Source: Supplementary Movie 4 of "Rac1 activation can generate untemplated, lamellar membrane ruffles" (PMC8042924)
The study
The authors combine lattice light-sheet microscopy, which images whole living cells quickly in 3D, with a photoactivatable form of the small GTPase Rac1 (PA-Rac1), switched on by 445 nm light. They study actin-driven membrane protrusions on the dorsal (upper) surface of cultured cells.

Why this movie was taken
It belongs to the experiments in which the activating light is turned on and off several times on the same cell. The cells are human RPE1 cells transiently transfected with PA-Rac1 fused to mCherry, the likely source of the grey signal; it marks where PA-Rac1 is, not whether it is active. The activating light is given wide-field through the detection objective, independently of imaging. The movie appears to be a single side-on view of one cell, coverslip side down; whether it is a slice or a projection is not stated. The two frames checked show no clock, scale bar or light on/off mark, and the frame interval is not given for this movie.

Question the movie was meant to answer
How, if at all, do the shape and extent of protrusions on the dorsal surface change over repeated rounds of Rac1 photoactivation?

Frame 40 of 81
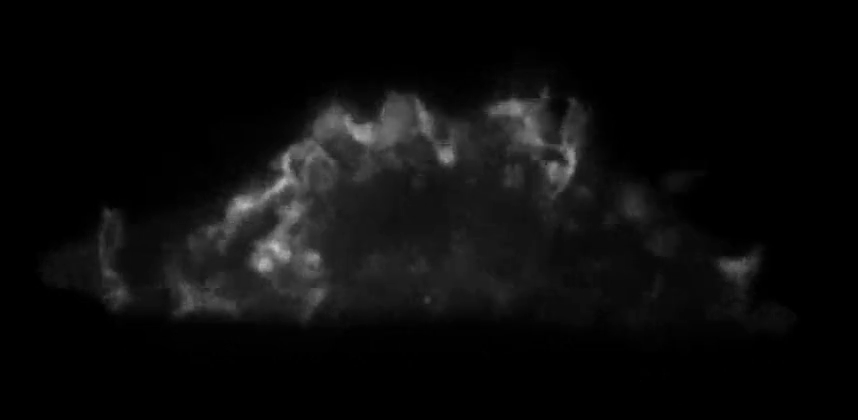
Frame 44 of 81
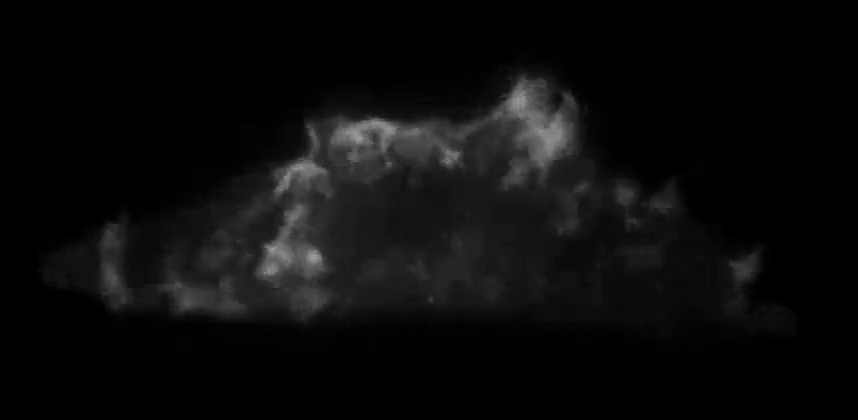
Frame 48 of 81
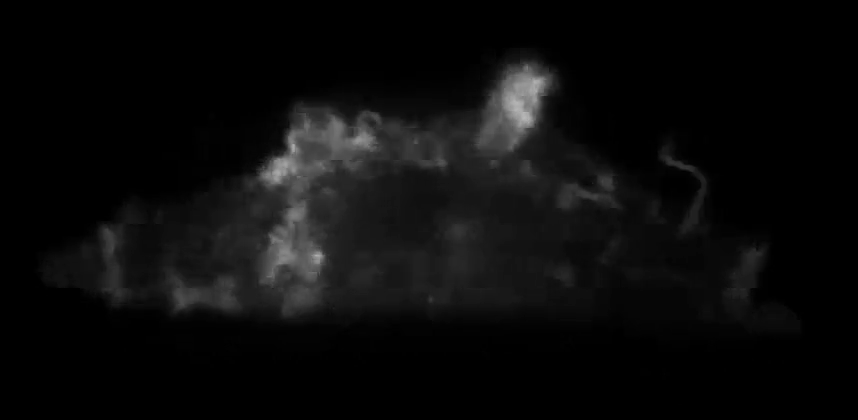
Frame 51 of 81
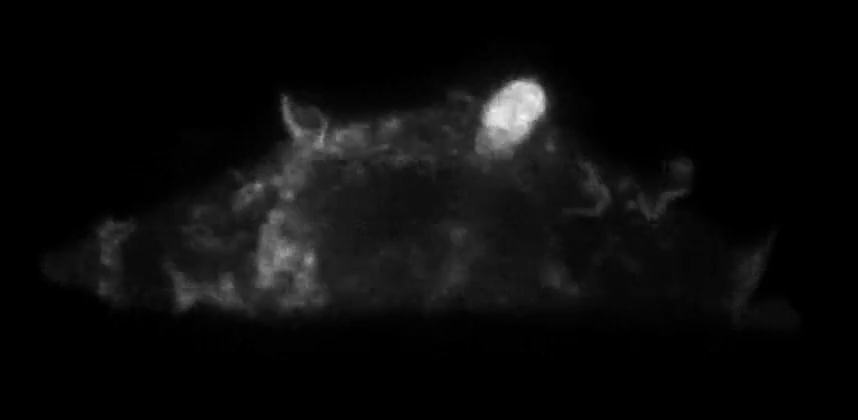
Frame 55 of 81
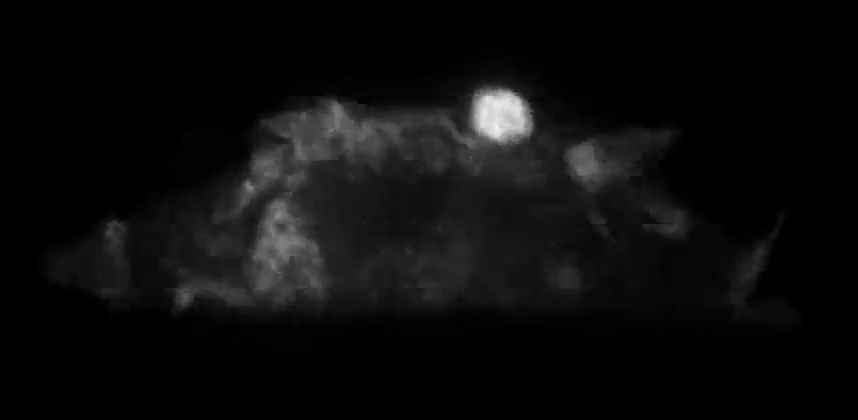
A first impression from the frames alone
A spread ruffle packs into a column and then a smooth, dense ball after the light goes off. Seen: the spread folds at 44 become a compact column at 46-48, an oval cap at 51 and a round ball at 53-55, brighter than anything else in the cell. My notes record signal around it rising by more than a quarter in one step, and the companion movie marks the light off. Established: an unsupported ruffle usually folds back into the surface and disappears. Inference: without active Rac1, this cell gathers excess dorsal membrane into a lasting packed body. Such a dark-phase membrane store would differ from both ordinary ruffle collapse and an ordinary bleb.

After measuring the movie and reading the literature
Ruffle collapses into bright ball after light-off
In one cell, after the light that switches on Rac1 was turned off, a large ruffled sheet crumpled into a dense bright ball that later unfolded again, which the source paper already shows and describes for this same ball.

The tests that would settle the cause cannot be run: there is no membrane dye, no myosin inhibition in this experiment and no set of unilluminated cells. The count is also small. One ball formed, in one cell, in one of two labelled dark periods, with no independent repeat in the five other movies opened.

The shape change itself is clear. A spread, folded ruffle becomes a column at frames 45-48, an oval at 50-52 and a round ball by 53. Solidity rises from 0.82 to 0.98 and mean grey from 105 to 194, making it the brightest object in the cell. The one-step signal jump is in the file (+39%, frames 49 to 50), but it falls next to a noisy, freshly coded frame, and Movie 6 shows a gradual gain.

Movies 5 and 6 show the same ball. In Movie 6 separate sheets meet, shorten and pack into a solid body about 4 um wide, from which sheets later grow back out. This argues against a bleb and against a hollow macropinosome. I therefore favour crumpled ruffle sheets. That the content is membrane rather than enriched PA-Rac1, and that myosin pulls it together, are inferences; the latter is the authors' statement.

Light-off as trigger is plausible for this event: Movie 5's side view turns OFF just before the column and Fig. 2c agrees. Against it, the first dark period made no ball, perhaps because long ruffles had not yet formed, and the light marks conflict: Movie 5's two views differ by several clock units, and its top view stays OFF during unfurling while Fig. 2c says ON.

The 'lasting store' claim fares worse. Bright area peaks near frame 51 and falls steadily, to about half by 65 and a quarter by 69. Fig. 2c has the light on again from about 1424 s, so persistence in the dark was not tested, and area conservation could not be shown.

The finding is in the source paper. Its text says folds 'collapsed onto very bright compact structures owing to actomyosin contractility' after the third stimulation and unfurled on re-activation. Fig. 2a-d boxes this ball, and the movie legends name it. Figs 4 and 6 show related folding and a model, not this ball. Nearest other work concerns cups becoming tubules after light-off and tubular membrane reservoirs. What is left is a time course of one ball. Low score.

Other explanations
1. PA-Rac1 protein enrichment rather than membrane packing: not excluded, single channel; about 20% as a contributor, 5% as sole cause. 2. Bleb: against it, built from merging sheets, solid and brighter than the rest of the cell; about 2%. 3. Closed fluid-filled macropinosome: against it, no hollow centre and sheets grow back out; about 3%. 4. Debris or artefact: against it, continuous formation in main, Movie 5 (two views) and Movie 6; under 1%. Scaling, saturation or projection overlap does affect brightness numbers, not the shape change. 5. Spontaneous ruffle collapse not caused by light-off: for it, one event, none in the first labelled dark period, and folding already at main frames 42-44; against it, label and figure timing and the paper's text; about 25%.

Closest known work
PMC8042924 (opened): nearest, the source; same cell, same ball, same explanation. What is left as new: only unplotted numbers (area and brightness time course, 1 of 2 dark periods). PMC8203412 (opened, passages): PA-Rac1 in RAW264 macrophages; after light-off about 30% of premacropinosomes close and about 70% become Rab10 tubules; same on/off logic, different structure. PMC11006906 (opened, passages): RAB10-dependent tubular plasma membrane reservoirs supply ruffles; same storage idea, inward tubules, no Rac1 light-off. PMC8355319 and PMC5481797 (search abstracts only): ruffle collision into macropinosomes; circular dorsal ruffle collapse.

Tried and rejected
Single-step jump as sudden recruitment: rejected, gradual in Movie 6. Integrated-intensity budget for conservation of membrane: abandoned; slice or projection, compression and near-saturation (Movie 6 whole-field signal also rises, 9050k to 11292k over frames 106-124, so conservation is not shown). First reading of the laser label failed from a wrong crop, redone. Early dark period tested for balls: none; the same threshold finds the later ball. Searched Movies 8, 9, 10 for an independent ball: none comparable; Movie 8's spot re-examined and, contrary to my first draft, it does condense from an irregular cluster. Fixed brightness threshold in Movie 5 also picks up the dense mass, so its raw object counts are not counts of balls.

